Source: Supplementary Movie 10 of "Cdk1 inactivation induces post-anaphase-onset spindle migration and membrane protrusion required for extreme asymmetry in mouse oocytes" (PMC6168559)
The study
The authors film living mouse oocytes, isolated from the ovary and cultured, through the first meiotic division, and use small-molecule inhibitors to test how the kinase Cdk1 and other factors affect the spindle, the chromosomes and the cell surface.

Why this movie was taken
It is one of a set of Cdk1 inhibition experiments. The oocyte was treated with flavopiridol (5 µM, a Cdk1 inhibitor) at 4 h after germinal vesicle breakdown (GVBD), a time chosen to be before the normal start of securin and cyclin B1 destruction. Green is SiR-Tubulin (spindle microtubules); red is H2B-RFP (chromosomes); overlap can look orange or yellow. Both are confocal maximum projections merged with brightfield, which shows the whole oocyte and its outline. Single panel. The printed clock is hours:minutes after GVBD, from 04:00 to 05:45, with frames 5 min apart. No scale is given for the movie.

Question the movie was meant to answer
After Cdk1 is inhibited at this stage, what happens to the spindle, the chromosomes and the oocyte outline, and when?

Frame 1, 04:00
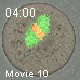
The oocyte is in meiosis I, held in an M-phase state by Cdk1-cyclin B1, with its paired homologous chromosomes (bivalents) gathered on a bipolar spindle. Mouse oocytes build this spindle without centrioles, from many microtubule-organising centres. Normally it moves toward the cortex, then the APC/C triggers destruction of securin and cyclin B1. Securin loss frees separase to cut the cohesin holding homologues together, while cyclin B1 loss lowers Cdk1 activity, and the cell pinches off a small polar body.

Flavopiridol uncouples these two arms: Cdk1 activity should fall while securin is probably still intact and restraining separase. The movie therefore asks what Cdk1 loss alone does to spindle, chromosomes and cortex, with the caveat that flavopiridol also hits other CDKs.

At 04:00 the oocyte still looks like a cell in late prometaphase or early metaphase I. SiR-Tubulin shows a broad, barrel-like bipolar spindle, and H2B-RFP marks a compact, slightly ragged band of chromosomes across its middle, so the bivalents have largely congressed and have not separated. The spindle lies somewhat off-centre with neither pole at the cortex. The oocyte outline is smooth and round, with no furrow or polar body, so no drug effect is evident yet.

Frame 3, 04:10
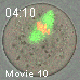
The spindle is being reorganised and carried toward the nearest cortex within ten minutes, an early response consistent with falling Cdk1 activity. Chromosomes and both poles shift together, more in the second five minutes, and spindle length barely changes, so the whole spindle is moving rather than elongating as in anaphase B. One pole now lies close beneath the cortex. In mouse oocytes spindle migration depends on actin, so actomyosin forces probably drive this too, though actin is unlabelled here.

The spindle also narrows, and SiR-Tubulin becomes denser in each half, suggesting microtubules are bundling or stabilising as Cdk1 substrates lose phosphate; some apparent narrowing could come from spindle rotation in the projection. The H2B-RFP plate has become uneven, with projections toward both poles. Bivalents may be stretched or misaligned by altered microtubule pulling, but they have not separated into two sets, as expected if cohesin still holds homologues together. The oocyte remains round, without protrusion or furrow.

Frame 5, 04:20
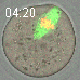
The spindle has completed its move to the cortex, and the oocyte surface is now responding. The outer pole advances steadily until it meets the cortex, with chromosomes and inner pole following. Since 04:00 the spindle has travelled almost a fifth of the oocyte's diameter, whereas in the paper's untreated oocyte it barely shifts between 04:00 and 04:30. Its length stays nearly constant, so this is still transport of the whole spindle, not anaphase elongation.

The cortex loses its smooth curve, subtly at 04:15 and clearly by 04:20. It flattens mainly to one side of the pole, leaving a blunt shoulder where the spindle touches, while the other side changes little. Falling Cdk1 activity probably relieves inhibition of the Ect2–RhoA pathway, letting actomyosin tension rise near the spindle; in starfish oocytes Cdk1 inhibitors do recruit active RhoA to the cortex [PMC5636809]. Spindle contact or pushing could contribute. There is no furrow yet.

The inner half-spindle tapers, and SiR-Tubulin overlaps H2B-RFP more, consistent with microtubules bundling through the midzone, although projection could produce this. The chromosomes remain one mass, but the plate is losing its form: it has become shorter across the spindle and thicker along it than at 04:10. Alignment is probably loosening while homologues stay joined.

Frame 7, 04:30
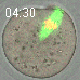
The cortex around the docked outer pole is now deforming strongly while the spindle holds its length. The flattened surface beside the pole sinks inward, mostly in the first five minutes, and becomes nearly straight. A blurred shoulder remains above it, close to the oocyte's original outline, and a small tip of SiR-Tubulin reaches past the sharp margin there. This could be the start of an out-of-focus protrusion over the pole, but it is not yet a polar body and no paired furrow is visible. Such local, fast flattening fits actomyosin contraction released by low Cdk1 activity; contact with the spindle probably focuses it, though neither actin nor RhoA is labelled.

Advance toward the cortex has largely stopped. The whole spindle instead slides sideways beneath the surface, its inner pole more than its outer pole. SiR-Tubulin grows denser, and the inner half and midzone narrow slightly while the outer half keeps its width, consistent with continued bundling. The H2B-RFP mass also shortens across the spindle by about an eighth, as if the chromosomes are being gathered toward its axis. It remains one ragged mid-spindle mass, so cortical remodelling is proceeding without homologue separation.

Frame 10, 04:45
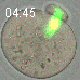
The oocyte is now extruding a polar-body-like protrusion although its homologues have not separated. The bump over the docked pole enlarges through 04:35 and 04:40 and is a broad, sharply bounded cap by 04:45, confirming that the tip seen at 04:30 was an early protrusion. The cap's outer face stays near the oocyte's original outline while the boundary beneath it sinks inward by about a fifth of the oocyte radius. The cap is therefore being carved off from its base more than blown outward, consistent with RhoA-driven actomyosin constriction once Cdk1 falls. An outer confinement such as the zona might also limit bulging.

The outer half-spindle comes to occupy the cap, while the H2B-RFP mass stays on the oocyte side, just beneath the boundary, which has descended toward it. The spindle shortens by about a tenth, so anaphase elongation is not driving extrusion. SiR-Tubulin still spans the boundary, so abscission cannot be inferred.

Between 04:40 and 04:45, the ragged plate becomes a compact mass elongated along the spindle axis, while the inner half-spindle weakens. The bivalents may be pulled unevenly toward the poles or be clustering as kinetochore attachments fail, and plate rotation could contribute. Cortical division and chromosome segregation now appear uncoupled.

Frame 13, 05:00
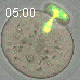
The cytokinetic boundary is now closing across chromosomes that have not cleared it. H2B-RFP reaches the boundary by 04:50, when a small separate spot also lies near the inner pole. It extends well into the cap by 04:55, and by 05:00 lies on both sides, joined through a neck that thins sharply in the last five minutes. The mass lengthens in both directions, its outer edge moving about twice as far as its inner edge, while the two ends of the spindle draw closer. Chromatin is thus stretched toward both poles of a shortening spindle. By contrast, in the paper's DMSO-treated oocyte two clean sets part inside a spindle that lengthens by about half. One separate H2B-RFP spot in the cap may be a stray bivalent or a separated chromosome; the projection cannot tell.

Poleward pulling and furrow squeezing probably both draw chromatin through, with intact cohesin and tangled bivalents possibly holding the bridge together. SiR-Tubulin spreads through the cap while the inner half-spindle shortens and collapses onto the chromosomes. Whether the bridge is cut or abscission finishes is not yet visible.

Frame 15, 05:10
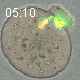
The oocyte is partitioning its chromatin into two masses, with a constricted microtubule bridge left between them. By 05:05 the continuous chromatin neck has become a thin H2B-RFP thread on the cap side, and SiR-Tubulin fills the oocyte side of the neck. By 05:10 the oocyte-side mass has shortened away from the neck, and only a small H2B-RFP spot remains there. The two masses cover nearly equal areas. This resembles midbody formation by a contractile ring compacting central-spindle microtubules, but abscission is not shown.

Such quick clearing argues against a strong, lasting cohesin-tethered bridge. Whole bivalents may simply have been sorted to either side, though separated or cut chromosomes cannot be excluded, and similar areas do not decide between these.

The cap chromatin swings toward one flank while the inner mass pivots about the neck, so cortical remodelling still moves both. By 05:10 the cap's fluorescence overlaps the oocyte and spills past its brightfield outline, but the boundary beneath the cap remains continuous. The cap has therefore not reopened into the oocyte; it is probably turning, out of the focal plane or between the paired images. SiR-Tubulin becomes more diffuse within the cap, consistent with spindle disassembly.

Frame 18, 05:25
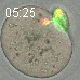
The oocyte is settling into a telophase-like state: its retained chromosomes round up while the polar-body-like cap stays mechanically restless. The inner H2B-RFP rod shortens by about 40% within five minutes, by 05:15, then broadens into a rounded cluster by 05:25 rather than shrinking further. It loses nearly all surrounding SiR-Tubulin, so its half-spindle has disassembled. Loss of the microtubules that stretched the chromosomes probably lets the rod relax into a ball; a change of viewing angle could account for part of this. Only the bridge persists, shorter and thinner by 05:25; compacted midzone microtubules probably outlast the rest, as in a midbody. Abscission has not visibly occurred, and nuclear envelope reformation, plausible with low Cdk1, cannot be judged.

The cap chromatin swings to the opposite flank by 05:15, back by 05:20 and across again by 05:25, while the cap changes shape and its attached neck shifts. The cap is probably rocking or rolling about its tether under uneven cortical contractility, though internal streaming could contribute. It remains distinct throughout. Broad SiR-Tubulin in the cap suggests that its microtubules are reorganised rather than fully lost.

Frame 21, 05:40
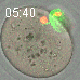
The oocyte keeps its retained chromosomes in a quiet, telophase-like state while the polar-body-like cap goes on moving about its tether. The inner H2B-RFP cluster stays a nearly round ball of almost unchanged size, with SiR-Tubulin left mainly at the bridge root. The chromosomes have neither tightened further nor been pulled apart, as expected once they have lost their half-spindle. Nuclear reformation at low Cdk1 activity is possible, but there is no clear swelling and no envelope marker.

The cap chromatin spreads into an open arc near the neck by 05:30, gathers at the oocyte-facing side by 05:35, then returns to the upper flank. SiR-Tubulin shifts into a lobe overlapping the oocyte at 05:35. Cap rolling over the oocyte surface probably explains this better than backflow, since the narrow bridge persists, though partial regression cannot be excluded.

The bridge lengthens at 05:30, then shortens, so its shortening by 05:25 was not steady maturation. H2B-RFP at its cap-side root suggests a trailing chromosome arm, perhaps delaying abscission, which remains unseen.

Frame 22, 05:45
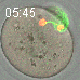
The oocyte ends the movie still tethered to its polar-body-like cap. The cap swings again, carrying its chromatin to the opposite flank as a compact ball ringed by SiR-Tubulin and overlapping the oocyte margin. The oocyte edge stays traceable beneath the rest of the cap, favouring rolling over the surface, though partial regression is not excluded.

The microtubule bridge is drawn into a longer, thin arch, probably because cap movement pulls on it or exposes more of its length. H2B-RFP spots sit near both ends, suggesting trailing chromosome arms or stray chromosomes, and abscission is still not visible. The retained cluster becomes lobed, with a knob at the bridge root, so its round outline at 05:40 was not stable and is weak evidence for nuclear reformation.

Overall, Cdk1 inhibition was followed by spindle docking within about 20 minutes, cap extrusion by 45 minutes and loss of the oocyte's half-spindle by about 85 minutes. Chromatin was caught in the closing neck and divided late, without a clean anaphase. Whether homologues separated or whole bivalents were partitioned remains unresolved.

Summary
Cdk1-cyclin B1 holds the oocyte in meiotic M phase, maintaining the spindle and restraining cortical contractility. Normally, securin loss and falling Cdk1 activity coincide; flavopiridol should lower Cdk1 activity while securin probably still restrains separase. At 04:00, the oocyte has a broad bipolar spindle, a congressed chromosome band and a smooth, round cortex. By 04:20, the spindle tapers and travels to the cortex at nearly constant length, where the surface flattens beside the docked pole. A protrusion begins at about 04:30 and becomes a broad cap by 04:45 as the boundary beneath it sinks inward, probably through actomyosin contraction, while the chromosomes remain one mass inside the oocyte. Between 04:50 and 05:10, chromatin stretches through the closing neck of a shortening spindle and divides into two masses, without a clean anaphase. By 05:25, the oocyte-side half-spindle has disassembled and its chromosomes have rounded up, leaving a thin microtubule bridge. The cap keeps shifting and remains tethered by that bridge at 05:45.

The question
The movie answers this partly. It clearly shows the sequence: the spindle tapers and reaches the cortex by 04:20, the outline flattens from 04:15–04:20, a cap extrudes by 04:45, and chromatin is caught in the neck at 05:00 and forms two masses by 05:10. The oocyte half-spindle is gone by 05:25, while microtubules persist in the cap and bridge through 05:45. Thus cortical extrusion starts before chromatin division. The spindle shortens by about a fifth between 04:20 and 05:00, whereas in the paper's DMSO-treated oocyte it lengthens by about half as two clean sets part. The movie cannot show whether homologues separated or whole bivalents were sorted, nor whether abscission finished. With one oocyte, no control in the same movie and no Cdk1 activity reporter, it cannot prove that Cdk1 loss caused each step.

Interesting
First, the whole spindle reaches the cortex within 20 minutes of the first frame, travelling almost a fifth of the oocyte's diameter. In the paper's untreated oocyte the spindle barely moves between 04:00 and 06:30, so coincident normal migration is less likely. Cdk1 loss may release actin-driven transport; later work from the same laboratory describes a normal spindle acceleration after anaphase onset [PMC7341875]. The movement is clear; its motor is uncertain. More age-matched vehicle controls, F-actin imaging and combined actin or myosin inhibition would test this.

Second, chromatin divides late while passing through the neck (04:50–05:10), stretching toward both poles. Furrow squeezing and spindle forces might sort intact bivalents into the cap. I am confident of the two masses, but not of their composition. Kinetochore labelling, chromosome spreads, a separase sensor and non-degradable securin would distinguish bivalent sorting from homologue separation or cutting.

Third, SiR-Tubulin persists in the cap after the oocyte half-spindle disappears (05:25–05:45), while the cap chromatin swings between flanks. The cap may favour microtubule assembly, or simply concentrate tubulin or dye; it may be rolling on its tether. The asymmetry is clear, its cause speculative. EB3 imaging, a second tubulin reporter and three-dimensional membrane imaging with acute actomyosin inhibition would help.

